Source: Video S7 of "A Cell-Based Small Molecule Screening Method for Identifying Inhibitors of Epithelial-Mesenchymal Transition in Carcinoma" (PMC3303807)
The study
The authors use NBT-II bladder carcinoma cells, an epithelial line that can be induced to undergo epithelial-mesenchymal transition (EMT) by EGF, HGF or IGF-1, to test how targeted small molecules affect cell dispersion and growth.

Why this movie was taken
It is a follow-up to the plate screen, for one compound, AZD0530 (a SRC/ABL inhibitor). Cells were plated sparsely, grown into colonies for 72 h, then kept overnight in medium with test compound where used; growth factor was added just before filming. Six panels, one colony each. Columns: EGF (A, D), HGF (B, E), IGF-1 (C, F). Top row, labelled Control: growth factor only. Bottom row: AZD0530 plus growth factor. Greyscale transmitted-light images (they look like phase contrast; the mode is not stated), with no colour marker. One image every 5 min for about 19 h; elapsed time is printed in each panel. No scale bar; doses for this movie are not stated.

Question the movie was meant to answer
How do colony shape, cell contacts and cell movement change over time under each growth factor, with and without AZD0530?

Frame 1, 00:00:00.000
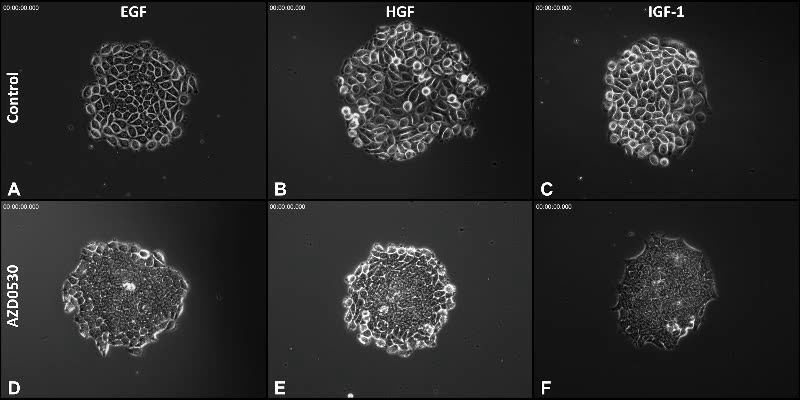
NBT-II carcinoma cells normally grow as epithelial colonies, held together by cadherin-based junctions and desmosomes coupled to actin and keratin. EGF, HGF and IGF-1 act through their receptor tyrosine kinases (EGFR, MET and IGF-1R), and in these cells each can trigger EMT, in which junctions loosen and cells spread, crawl and scatter. SRC lies downstream of such receptors. Other work links it to junction disassembly and focal adhesion turnover, so AZD0530 tests whether dispersal needs SRC/ABL activity.

All six colonies are still cohesive islands, with essentially no cells migrating away, but they do not start alike. Control cells are individually outlined by bright halos, which suggests rounded, thick borders. The HGF colony is the loosest, with spindle-shaped cells and gaps in its interior; this may be early scattering or colony-to-colony variation. The AZD0530 colonies have tightly packed interiors where borders are hard to resolve, most strikingly in the IGF-1 colony. Its edge bows inward in smooth arcs between points, probably under tension from actin cables spanning several cells. The EGF and HGF colonies under drug keep a rim of more distinct, rounded cells. Because growth factor has only just been added, this compaction probably reflects overnight SRC/ABL inhibition strengthening cell contacts, though each condition is represented by one colony.

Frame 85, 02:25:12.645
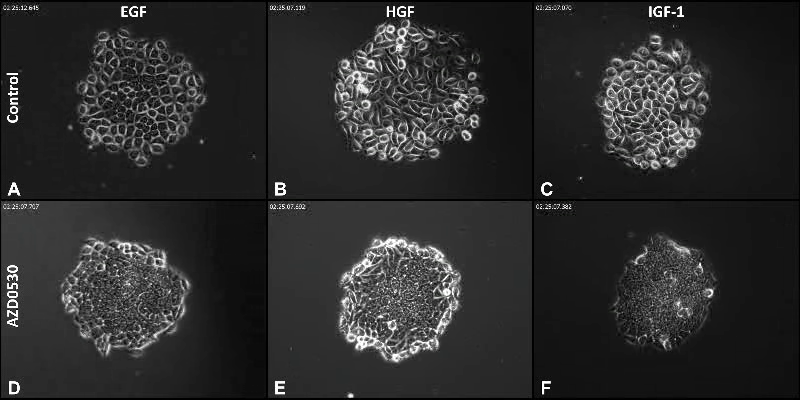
Growth-factor signalling is beginning to loosen the control colonies, though the cells have not yet scattered. Under EGF the rim goes first: its cells round out and push outward as the colony gains about 30% in area, while the central cells stay packed and polygonal. Edge cells have fewer neighbours and free substrate to crawl onto, which probably explains this order. HGF-treated cells keep changing shape and neighbours, and the interior is now largely spindle-shaped, with little net spreading (about 10%). IGF-1-treated cells rearrange too: one flank loosens enough to open a notch by about 01:20, which closes again by the end, and the colony grows only slightly. Bright round cells that come and go could be dividing or loosely attached.

With AZD0530, all three interiors remain largely compact. The EGF colony's outline barely moves, whereas under HGF rim cells elongate and the colony widens by about a fifth, more than its control, so the drug does not abolish motility there. The IGF-1 colony stays the same size but loses several smooth edge arcs, perhaps as tension is redistributed while cells round up nearby.

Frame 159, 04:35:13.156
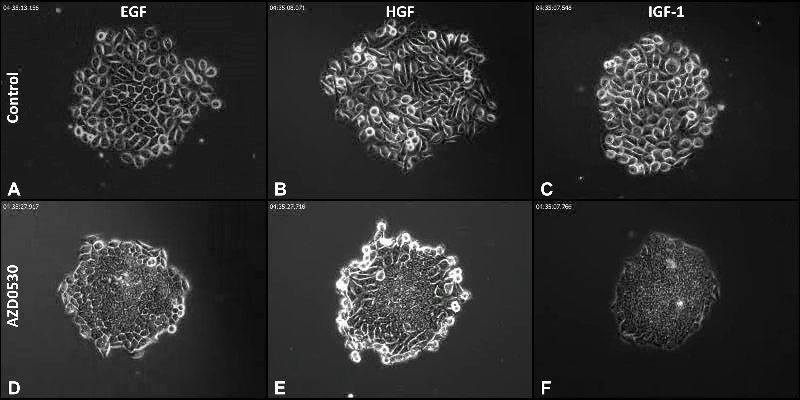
All three control colonies are now spreading, and EGF leads. EGF-treated cells push out mainly on one flank as a loose cluster, adding about a sixth to the colony's area, while the central cells keep their polygonal contacts. HGF-treated cells add less than a tenth, but the round outline becomes angular as groups of cells advance in different directions. Many interior cells are slender and locally aligned, suggesting they crawl past one another in streams, with weakened but not lost contacts. Under IGF-1 the colony enlarges about as much as under HGF, and loosening reaches its centre, where packed polygons become separately outlined, rounder cells; contact weakening and spreading therefore advance together here.

AZD0530 does not hold back HGF-driven spreading at this stage: the drugged colony grows by about 15%, at least as fast as its control. Rim cells protrude as short chains, and cells behind them elongate toward the edge, eating into the compact core. MET probably retains SRC/ABL-independent routes to motility, or inhibition is incomplete. The EGF colony under drug barely expands. The IGF-1 colony stays compact with a smoother margin; most of its bright round cells flatten back, consistent with completed divisions, but one bright spot in its core stays fixed in place.

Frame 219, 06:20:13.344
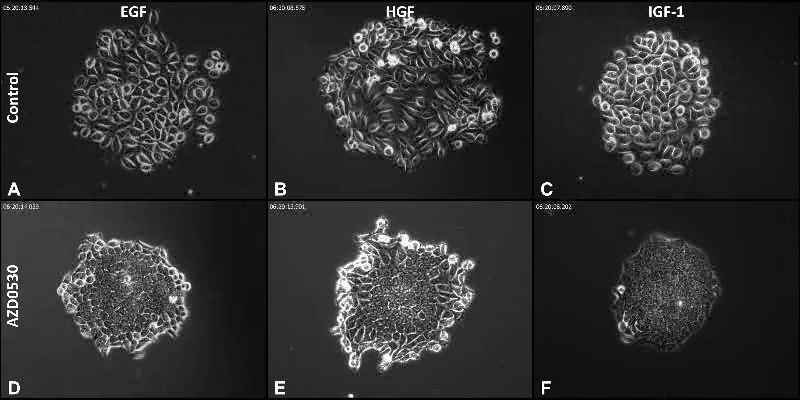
EGF-driven loosening has now reached the colony centre. The packed polygons there have become separately outlined, often spindle-shaped cells with gaps between them, so the earlier edge-first pattern was a delay rather than lasting resistance. A small group on the leading flank has almost separated, and another file of cells extends from the rim. HGF-treated cells go further: the interior thins into flat, elongated, locally aligned cells, while bright, rounded cells concentrate nearer the margin, where a few seem to detach. Outward crawling probably spreads the centre faster than division refills it. IGF-1-treated cells keep rearranging with only slight spreading.

Under AZD0530, HGF-treated cells keep elongating radially behind the rim and the compact core shrinks, yet rim cells mostly stay connected in chains. Motility therefore persists, perhaps with contacts retained. The EGF colony holds its outline. A few cells at the IGF-1 colony's margin round up and stay rounded; division or local loosening could explain this, but the interior remains compact.

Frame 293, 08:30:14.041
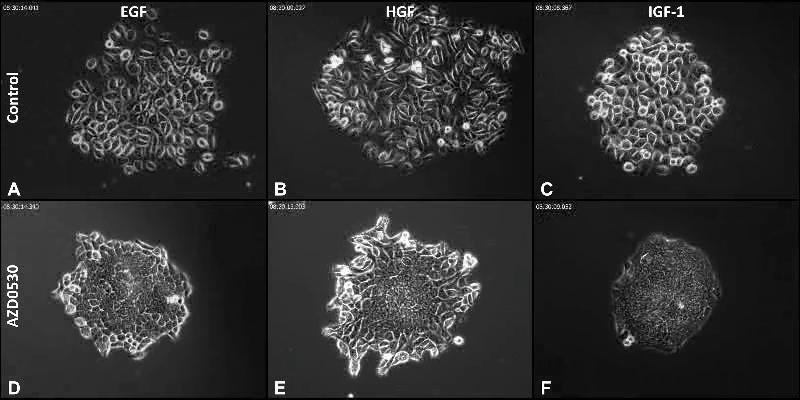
Under EGF, cells now begin to leave the control colony. On one lower flank a file of cells stretches outward over about an hour, then breaks almost free as a small cohort, while the group that had nearly separated earlier is reabsorbed. Early separation thus looks reversible, probably because junctions still re-form. HGF-treated cells stream through the interior in aligned bands, then become shorter and more variously oriented, filling the thinned centre. That thinning was therefore partly transient redistribution, even as one upper flank keeps advancing. IGF-1-treated cells round and loosen further, with only slight widening.

AZD0530 still prevents most detachment, but not expansion under HGF. That colony widens by about a tenth, close to its control's gain, as rim cells advance and fill in between protrusions that stay anchored; one rounded cell comes away at the rim. More individual cells become resolvable inside the EGF colony's rim, suggesting its compact core is loosening. At the IGF-1 colony's margin, one cell rounds up and becomes a pair, supporting division over dispersal.

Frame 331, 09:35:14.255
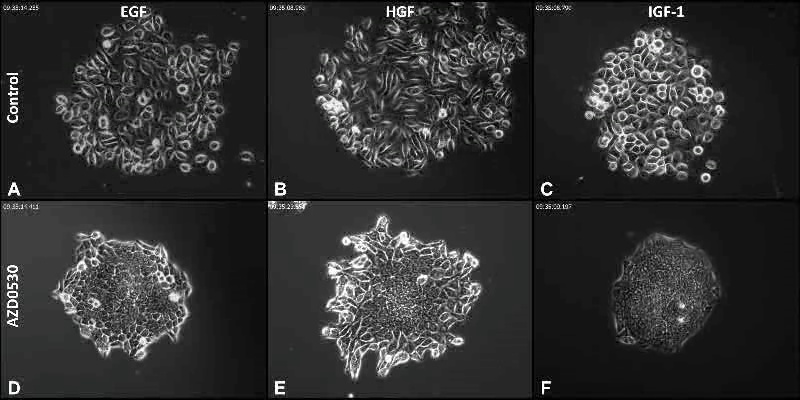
EGF-treated cells are now clearing the colony centre, as HGF-treated cells did earlier: the middle becomes sparse while cells crowd around it, consistent with outward crawling against weakened contacts. The escaping cohort breaks up, leaving one cell alone outside while others stay close to the rim. Under HGF, a thin centre of slender, aligned cells reappears after the recent filling-in, so the interior seems to redistribute repeatedly; the colony also widens by nearly a tenth, mainly where one lower flank moves out.

IGF-1 produces its first clear separation: two rounded cells leave the lower flank together within about 20 minutes and remain just outside it. They could be daughters or neighbours. Behind them, gaps open between clusters that keep polygonal contacts, so loosening is uneven.

AZD0530-treated colonies nearly hold their outlines. Under HGF, a cell rounds up at a protrusion's tip without leaving, and the earlier rounded rim cell stays beside the colony, so its detachment was at most partial. The IGF-1 colony's marginal pair flattens back in, again favouring division. A second bright spot appears in its core, from either division or cell death.

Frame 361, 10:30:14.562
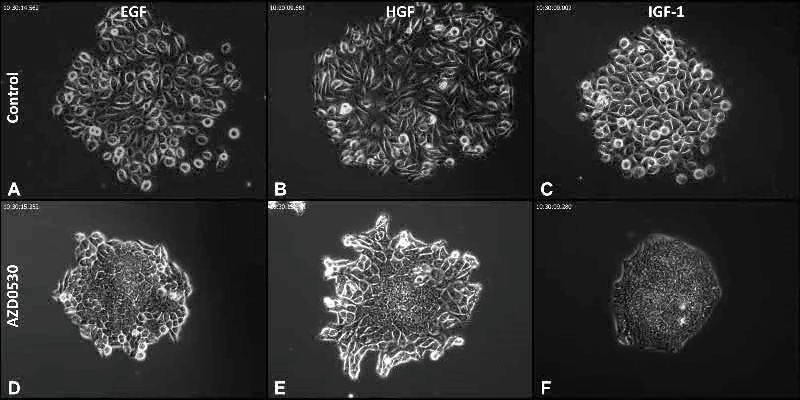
Loosened control cells keep crawling without dispersing outright: cells move back as readily as out. Under EGF, the cell left alone outside approaches the lower flank and rounds up, while elongated cells refill the sparse centre. The margin sends out new bulges, so clearing was partly redistribution, as under HGF. HGF-treated cells rotate and slide as aligned bands, shifting the thin zones, while others fill a notch in the lower margin. Under IGF-1, the two separated cells rejoin the margin within about 20 minutes, and many interior gaps close as cells flatten against neighbours. These cells probably still form cadherin contacts when they collide.

AZD0530-treated outlines barely move. Under HGF, a rounded cell near the core's edge becomes a bright pair that then flattens back among its neighbours, good evidence of division within the colony; protrusions stay anchored. The two bright spots in the IGF-1 colony's core persist for nearly an hour without clearly resolving into flattened daughters, leaving slow division or cell death open.

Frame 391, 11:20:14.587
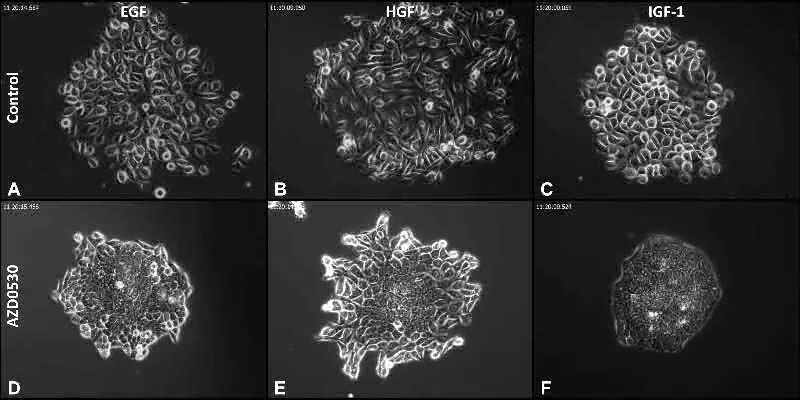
EGF-treated cells now divide as well as wander. The lone cell that had rounded up beside the lower flank apparently becomes a pair within about 20 minutes, so its rounding was probably mitosis. The pair then dims and gathers with a neighbour into a loose cluster outside the colony, while another rounded cell comes away just below the rim. HGF-treated cells thin the lower interior as slender, aligned bands crowd into the lower margin, whose edge scarcely advances, so this is again mostly redistribution. Under IGF-1, central cells press into broader polygons while marginal cells on the upper flank elongate beside an opening gap: contacts recover in one region and loosen in another.

AZD0530-treated outlines still hold, yet bright cells round up within the compact cores under EGF and HGF. The IGF-1 colony's core goes from two bright spots to at least four, some paired. Asynchronous divisions in a cohesive sheet would fit, but dying cells could also persist as bright spots.

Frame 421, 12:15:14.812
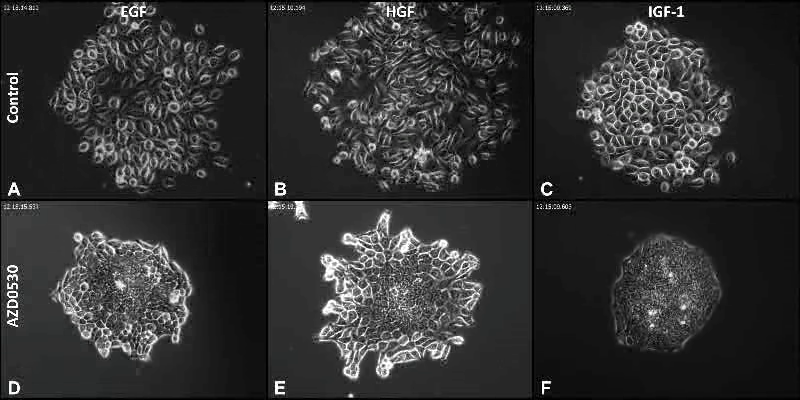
EGF-treated cells keep dividing outside the colony without escaping. The rounded cell just below the rim becomes a pair within about 10 minutes, good evidence of mitosis, and within roughly half an hour the pair can no longer be told apart from marginal cells. The loose cluster nearby also moves back to the rim, while the centre clears again. HGF-treated cells reverse their earlier crowding: aligned lower bands break into shorter, variously oriented groups and the thin interior refills. A bright, irregular clump persists near the lower margin, perhaps piled-up or dying cells. Under IGF-1, central polygons stay joined while a single cell leaves the lower flank and stays just outside.

AZD0530-treated outlines remain almost fixed, consistent with firmer contacts or weaker crawling. Under HGF, the rounded cell in the core flattens within about 20 minutes, so rounding there is transient. The IGF-1 colony's main bright spots instead persist in place without visible daughters, tipping the balance toward dying or extruded cells rather than mitosis.

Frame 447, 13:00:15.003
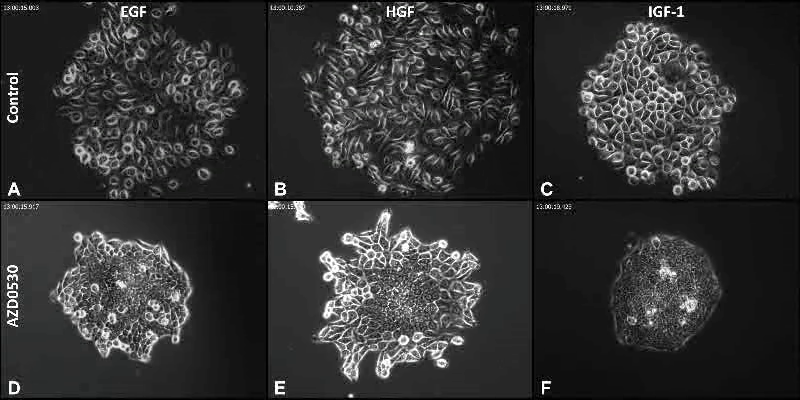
Control cells still trade places more than they disperse. Under EGF, crowding shifts again: cells refill one side of the sparse centre as the opposite side thins, while a few cells loosen along the lower margin and one remains just outside it. Under HGF, aligned bands break into smaller groups. A bright cell inside one flank elongates into a pair within about 10–20 minutes, good evidence of division during migration. The lower clump spreads and dims, then contracts to two bright spots, so piled-up or dying cells remain plausible. Under IGF-1, the lone cell rejoins the rim within about 10 minutes. Central polygons stay joined around an enclosed gap on the upper flank, probably kept coherent by surviving junctions.

AZD0530-treated outlines barely change, yet more interior cells round up under EGF, and rounding under HGF is again often transient. In the IGF-1 colony, new rounded cells appear beside persistent bright spots, enlarging the clusters. Mitosis may add to them, but crowding-driven extrusion, known in other epithelia, would also fit.

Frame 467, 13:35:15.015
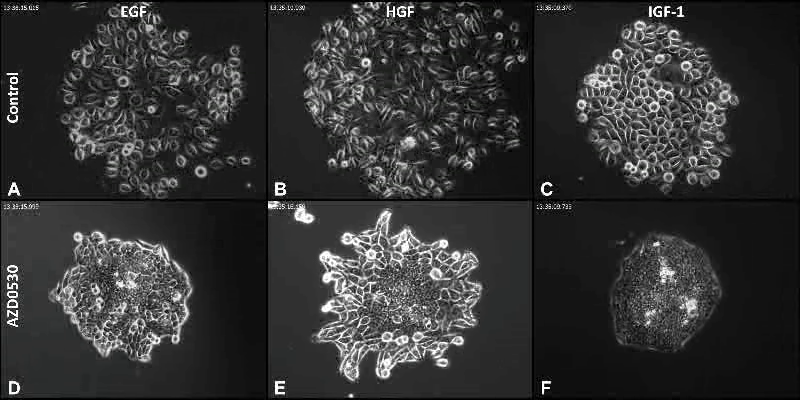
EGF-treated cells again leave the colony, this time as several individuals off the lower flank. One that has crawled outward appears as two after about 20 minutes, and these then drift slightly apart, so division may be adding to the emigrants. A larger cell beside them stays rounded and nearly stationary. The colony's centre remains sparse. HGF-treated cells open notches on both sides of the lower margin, partly necking off a lobe that stays attached; the bright clump persists above it. Under IGF-1, polygonal contacts and the enclosed gap hold, while a few cells round up around the gap.

AZD0530 still holds outlines nearly fixed without stopping division. In the EGF colony, a rounded interior cell becomes a pair and then flattens, while bright spots accumulate in the core. Under HGF, a rounded cell at the core's lower edge becomes a pair whose members separate. In the IGF-1 colony, one isolated rounded cell disappears into the sheet but the main bright clusters persist, suggesting mitotic rounding alongside longer-lived dying or extruded cells.

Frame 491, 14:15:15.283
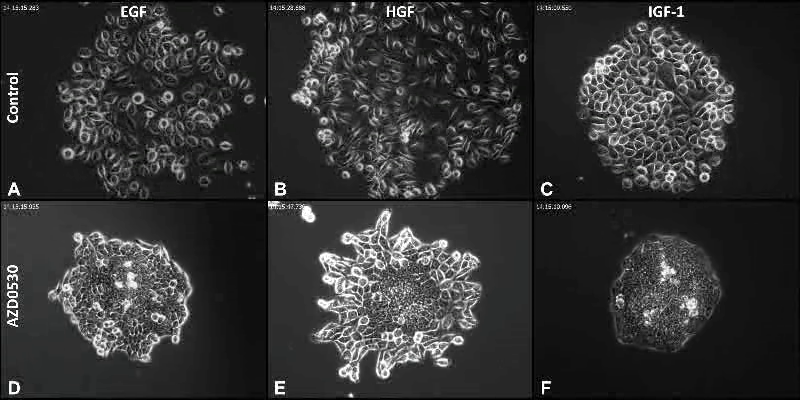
EGF-treated cells alternate between regrouping and separating. The emigrants below the colony gather into a loose cluster within about 15–20 minutes, then string out again as a file. The large rounded cell beside them gives way to smaller cells as they arrive, so it may have divided. The crowded neighbouring flank spreads apart, refilling part of the sparse centre, and one cell leaves that flank and crawls to the field's edge within about 15 minutes. This is the clearest single-cell escape so far, suggesting that its contacts were released fully.

HGF-treated cells stream along one flank in aligned bands, then shorten, with bright, rounded cells crowding its margin. The lower notches fill, leaving an enclosed sparse zone, so the lobe was not pinching off. Under IGF-1, the outline becomes rounder and flattened cells spread beside the narrowing gap, while polygonal contacts hold.

AZD0530-treated outlines barely change. Several rounded cells under HGF flatten back. At the IGF-1 colony's margin, a cell rounds up and later looks double, probably mitosis, while the core's bright clusters persist.

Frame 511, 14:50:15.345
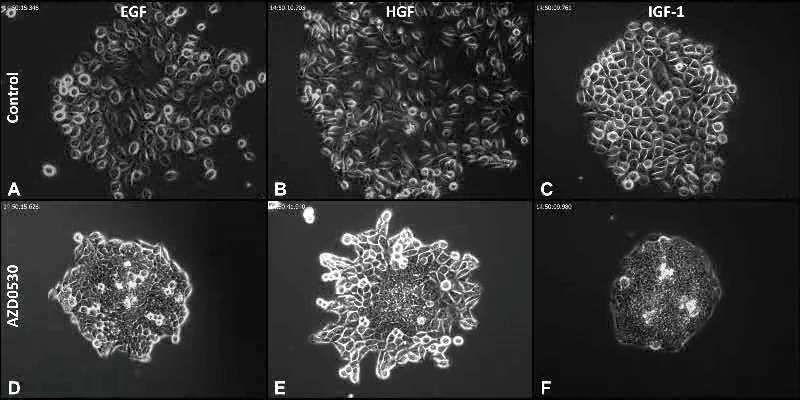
EGF-treated cells complete another single-cell escape. A rounded cell at the lower flank drifts clear within about 15 minutes, then stays rounded and almost stationary outside, so contact loss need not lead to sustained crawling. The other emigrants remain separate, while the colony interior thins again. At about 14:45 rounded cells also enter at the field's corner beyond the upper flank; they may come from the cropped top of this colony or from elsewhere. HGF-treated cells break up the crowded upper flank: its bright, rounded cells spread into elongated ones. On the opposite lower flank, cells line up into a compact band, reopening a recess beneath it, which suggests collective streaming more than individual scattering. Under IGF-1, the enclosed gap narrows to a slit while marginal cells loosen below, and the central polygons hold.

AZD0530-treated outlines still hardly advance. Under HGF, the flat cell behind a long-rounded tip cell at the lower rim rounds up beside it, so these two are neighbours rather than new daughters, and both stay beside the colony. At the IGF-1 colony's margin, the earlier double-looking cell flattens back, supporting mitosis, and another rounds up nearby. Bright clusters persist in its core, and are spreading in the EGF colony's core too.

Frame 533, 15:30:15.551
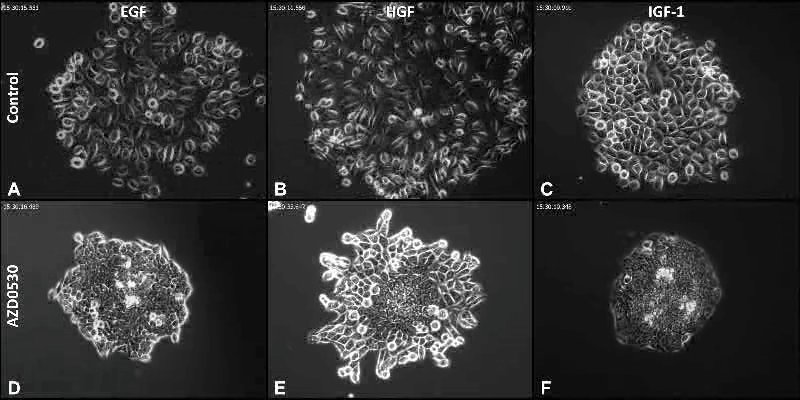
EGF-treated cells move both back and out. The rounded cell that had settled clear of the lower flank now crawls steadily back and meets the rim by the end of the interval, and a rounded cell that had entered the field beyond the upper flank drifts toward the colony. Off the opposite lower flank, however, another emigrant keeps moving away. Rounded and elongated cells partly refill the centre. HGF-treated cells dissolve their compact lower band and become roughly radial around the persistent bright clump, while the margin smooths. The recess vanished within about 10 minutes; its sharp edge was probably partly compression. Under IGF-1, flattened cells occupy most of the remaining slit, and marginal cells stay loosely attached, consistent with surviving adhesion.

AZD0530-treated outlines still hold. Under HGF, a rounded cell beside the core apparently becomes a pair, then flattens within about 25 minutes, suggesting mitosis; several others round up at the core's lower edge. In the IGF-1 colony, marginal rounding remains transient while the core's bright clusters persist, and the EGF colony's core clusters keep enlarging.

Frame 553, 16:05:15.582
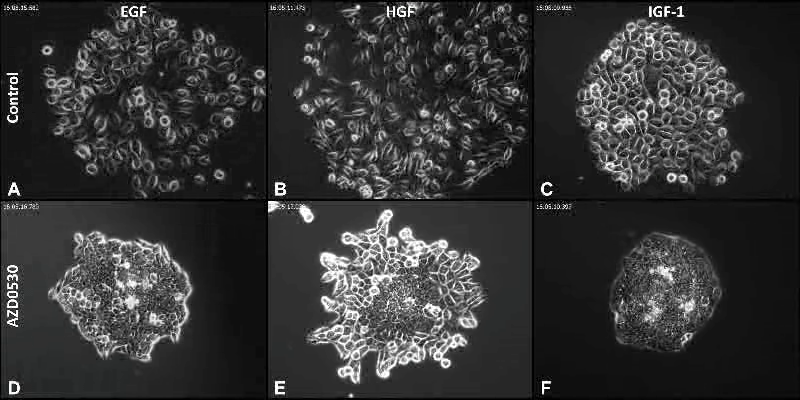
EGF-treated cells show that emigration need not reverse. The emigrant that had been moving away from one lower flank leaves the field within about 25 minutes; it is not the rounded cell that had just returned on the opposite side. Beyond the upper flank, a rounded cell approaches the rim by 15:50 but sits outside it at the end, so contact is not always followed by reattachment. HGF-treated cells dissolve their radial array: short, rounded cells gather near the bright clump, slender ones line up in parallel below, and one upper flank thins, leaving scattered cells outside. Migration therefore stays locally coordinated but keeps changing direction. Under IGF-1, a rounded cell at the lower rim becomes a pair within about 10 minutes, probably by mitosis. The nearby margin indents and the enclosed gap begins to widen again, so its closure has reversed.

AZD0530-treated outlines hold. Under HGF, several rounded cells at the core's lower edge flatten back, although a bright pair remains. Some rounded cells under EGF and at the IGF-1 margin also flatten, suggesting that retained contacts reincorporate them. The IGF-1 core's bright clusters persist, somewhat reduced.

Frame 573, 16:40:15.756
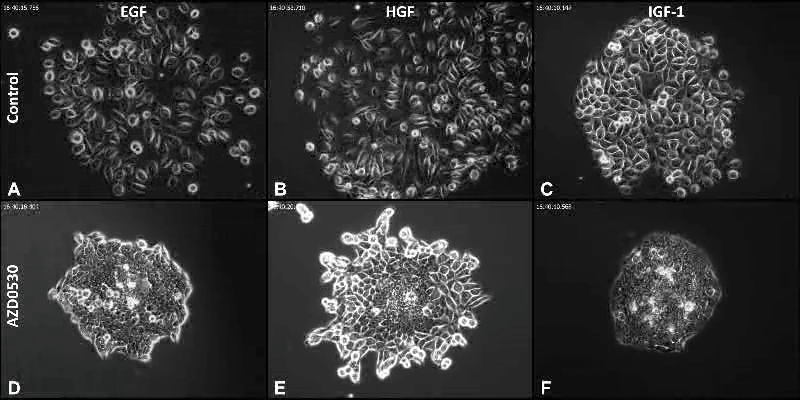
EGF-treated cells are now dispersing more convincingly. The rounded outlier beyond the upper flank, which had earlier approached the rim, crawls steadily away throughout the interval. Several cells also stand clear of the opposite lower flank, and the cells still in the colony are spaced more evenly. A rounded shape therefore does not mean a cell is dividing or immobile.

Under HGF, the long-lived bright clump largely breaks up into separate rounded cells, so piled-up living cells now seem more likely than a mass of dying ones. Slender cells below it stay aligned while the upper-left interior thins and cells crowd the opposite flank. Under IGF-1, the probable daughter pair dims and becomes hard to distinguish from marginal neighbours, as reattachment would produce. The enclosed gap persists and the lower indentation remains.

AZD0530 still holds the outlines. Under HGF, the bright pair beside the core gives way to a single rounded cell, while protrusions stay anchored. In the IGF-1 colony, the marginal rounded cell flattens but bright spots multiply inside, reversing their recent reduction; mitosis and extrusion both remain possible.

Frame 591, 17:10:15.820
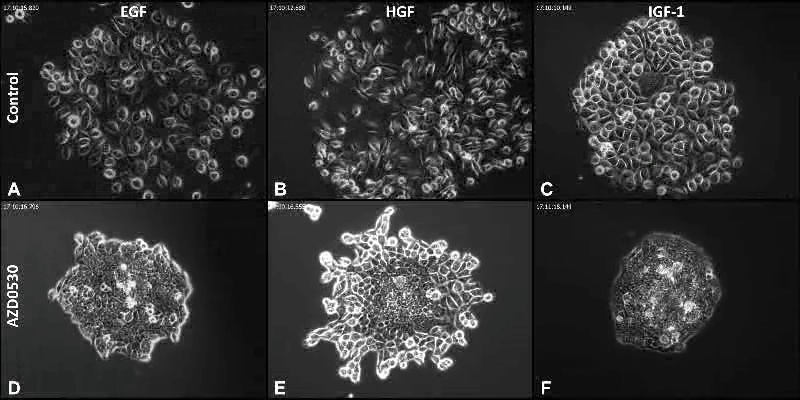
HGF-treated cells keep redistributing collectively. The aligned array in the lower interior breaks within about 15 minutes into shorter, variously oriented cells, while the thin upper-left interior widens into a nearly bare zone with isolated cells and the opposite flank stays crowded. Bright cells regroup into new small clumps there, supporting transient piling-up over death. EGF-treated cells stay widely spaced. The outlier beyond the upper flank is joined by a second rounded cell by about 16:50, either a daughter or another emigrant, and the two remain outside the colony. Under IGF-1, cells fill the lower indentation as a notch opens on one side and the enclosed gap widens and rounds, so the colony spreads outward without closing its interior.

AZD0530-treated outlines hold. Under HGF, a slender rim protrusion gives way to a rounded cell that stays attached, through retraction or mitotic rounding, and most rounded core cells flatten. Bright clusters persist in the EGF and IGF-1 cores: those under IGF-1 stay near their largest extent, while those under EGF dim and partly recover.

